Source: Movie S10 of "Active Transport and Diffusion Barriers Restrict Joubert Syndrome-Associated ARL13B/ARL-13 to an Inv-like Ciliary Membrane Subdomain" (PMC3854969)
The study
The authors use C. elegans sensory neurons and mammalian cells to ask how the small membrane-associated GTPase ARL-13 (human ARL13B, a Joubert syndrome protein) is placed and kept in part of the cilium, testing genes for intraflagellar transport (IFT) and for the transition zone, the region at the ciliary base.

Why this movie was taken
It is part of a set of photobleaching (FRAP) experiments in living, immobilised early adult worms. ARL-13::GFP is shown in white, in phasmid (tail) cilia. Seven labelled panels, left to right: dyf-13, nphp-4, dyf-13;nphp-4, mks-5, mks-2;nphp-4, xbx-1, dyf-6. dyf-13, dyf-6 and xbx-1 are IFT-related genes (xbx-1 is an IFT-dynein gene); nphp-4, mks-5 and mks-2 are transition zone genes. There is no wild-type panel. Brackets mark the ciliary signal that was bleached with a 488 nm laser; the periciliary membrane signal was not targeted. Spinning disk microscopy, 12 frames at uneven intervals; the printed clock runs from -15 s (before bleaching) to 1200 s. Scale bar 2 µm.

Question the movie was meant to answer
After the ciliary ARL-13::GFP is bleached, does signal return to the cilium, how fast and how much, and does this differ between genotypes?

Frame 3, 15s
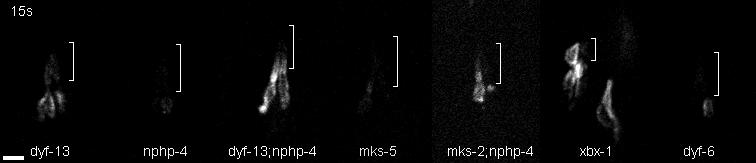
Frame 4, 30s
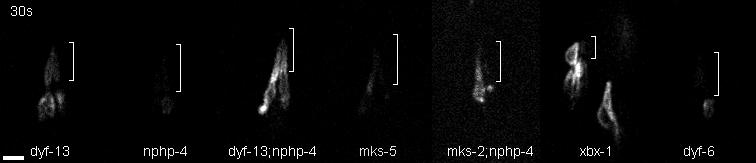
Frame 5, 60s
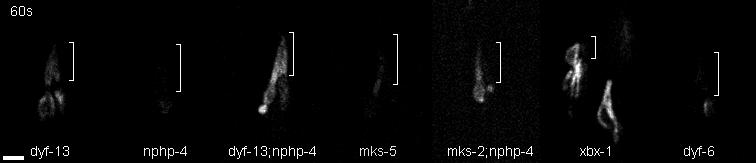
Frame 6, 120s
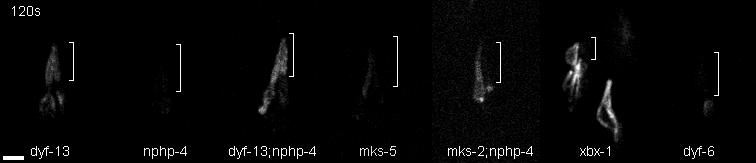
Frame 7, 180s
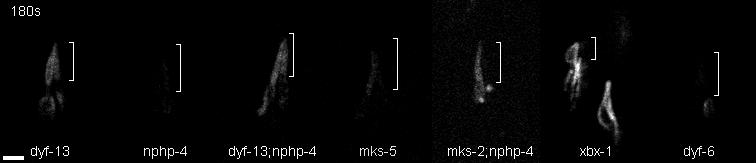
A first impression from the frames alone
Different refilling profiles suggest gate-limited versus diffusion-limited recovery. Frames: dyf-13;nphp-4 refills as a clear base-to-tip gradient continuous with the bright base, which lengthens and flattens by about 60-120 s. dyf-13 cilia are dim but already occupied along much of their length by 30 s, with only a mild gradient, and then brighten as a whole up to about 180 s. Known: if spreading within a compartment is faster than entry, the compartment fills almost uniformly; if entry is easy, a diffusion gradient shows. Inference: in dyf-13 the base is probably the slow step, and adding nphp-4 loss may move the limit to movement along the cilium. Profile shape is less sensitive to unequal reservoirs than amplitude is.

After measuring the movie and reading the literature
Both mutant cilia refill from base to tip
After bleaching, all four cilia measured in two mutant worms refilled as a gradient from base to tip, differing clearly only at the first time point, so the movie does not show that one mutant is limited by its gate and the other by diffusion.

Tests first. Two that the claim needs cannot be run: half-cilium bleaching in these genotypes and repeat animals. A third, run after my first draft, went against my own explanation.

The first reader saw dyf-13 fill almost evenly and dyf-13;nphp-4 fill as a gradient, and inferred a slow gate in one and slow diffusion in the other. After separating the cilia, correcting drift and measuring at equal distances from the bleach edge, 4 of 4 cilia, from one animal per genotype, refill from base to tip. At 15 s both double-mutant cilia are steeper (0.20, 0.18) than both dyf-13 cilia (0.39, 0.36). At 30 s they overlap (pooled 0.51 v 0.53), and at 60 s the pooled order reverses (0.66 v 0.43). So the gradient in the double mutant is real, a difference at 15 s is seen, but dyf-13 is not nearly uniform by 30 s.

The inference does not follow. In a simple simulation at equal diffusion, a tight gate makes the early profile steeper than an open one, 0.19 against 0.29 at 15 s. Opening the gate alone therefore predicts the opposite of what is seen at 15 s. The simulation is not fitted and proves no mechanism.

The double-mutant animal was also not fully bleached. The specimen moved 12 pixels and the drawn bracket 26; restored to the anatomy, about the lowest 10 of 43 bracketed rows kept signal, chiefly in the left cilium, 1 of 2. Figure S4B shows the same stub inside the bracket. This explains why refilling looks continuous with a bright base. It does not explain the steepness: the right cilium, cut near its own base, is just as steep, and a simulated stub does not steepen the profile. I therefore withdraw that explanation. Whether the stub is ciliary or transition-zone membrane is untested.

What remains is the source paper's own result, faster exchange in the double mutant (14 s v 50 s; n = 4 and 5). One incompletely bleached example does not overturn those averages. The other movies cannot test the profile: S9 shows no clear base-first loss, S11 is too dim, S12 lacks both genotypes.

Limits: one animal each, clipped background, saturated pre-bleach frame, total signal that rises early for unknown reasons, and a dyf-13 index that fails to flatten from 30 to 60 s. The cause of the 15 s difference is open; it may be noise, focus or a small contribution from in-place recovery. It is not evidence for two limiting regimes.

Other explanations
1. First reader's model: gate-limited dyf-13, diffusion-limited double mutant. For: 15 s order in 2 v 2 cilia; dark gap at the dyf-13 base, absent in the double mutant; half-times 50 v 14 s. Against: dyf-13 graded in 2 of 2 cilia; no contrast at 30 s and reversal at 60 s; simulation needs a difference in diffusion as well. About 7%.
2. Incomplete bleach plus staggered bases of two pooled cilia. Shown to exist and to make refilling look continuous with a bright base; the pooled fixed-window index of 0.10 at 15 s rises to 0.19 when measured from the bleach edge. Does not explain the remaining 15 s difference. About 8% as the whole cause.
3. Noise, clipping and focus in one animal each: background is clipped to 0, and the dyf-13 index falls 0.53 to 0.43 between 30 and 60 s. Could cause the 15 s difference; about 10%.
4. In-place GFP recovery in dyf-13: with both pools bleached it regains 1.5% and 2.2% of displayed pre-bleach signal at 15 and 30 s, v 6.9% and 11.7% here. Too small to dominate, but it could flatten the 15 s profile somewhat.

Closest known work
Nearest: PMC3854969 (source, opened): same strains and animal; already reports easier exchange in the double mutant, from whole-region ratios. Left as new here: only a profile measurement in one animal per genotype, a 15 s difference without a cause, and the bracket error in the movie. PMC3393724 (opened, only abstract-level passages seen): half-cilium bleach with a one-dimensional diffusion fit, but a soluble dye in detached olfactory cilia. PMC4794247 (opened, no match for FRAP or dyf-13). PMC5087665 and PMC4132089 (search openings only): barrier crossing by membrane reporters; separating ciliary entry from exit.

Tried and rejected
Rejected: my first conclusion that the unbleached stub produced the steep profile and that the right cilium matched dyf-13 at 15 s. With matched windows the right cilium is steeper (0.18 v 0.36-0.39), and the simulation does not make stubs steeper. Windows matter: fixed windows gave dyf-13 0.30 v right cilium 0.19 with overlapping ranges, and a check gave the right cilium 0.35.
Straight column strips made dyf-13 left look nearly uniform (0.91) and right steep (0.27) at 15 s; the strips ignored lean and sideways drift of a few pixels, and after correction the two agree (0.39, 0.36).
The first simulation used windows from the anatomical base that included the stub; a check matches the windows used on the data. It is illustrative, not fitted.
Mass balance failed: total signal rises in the first 30 s (80k to 95k double; 31k to 42k dyf-13), and left proximal signal does not fall while distal rises.
nphp-4 and dyf-6 were too dim. Bracket detection in a check caught label text and crashed.

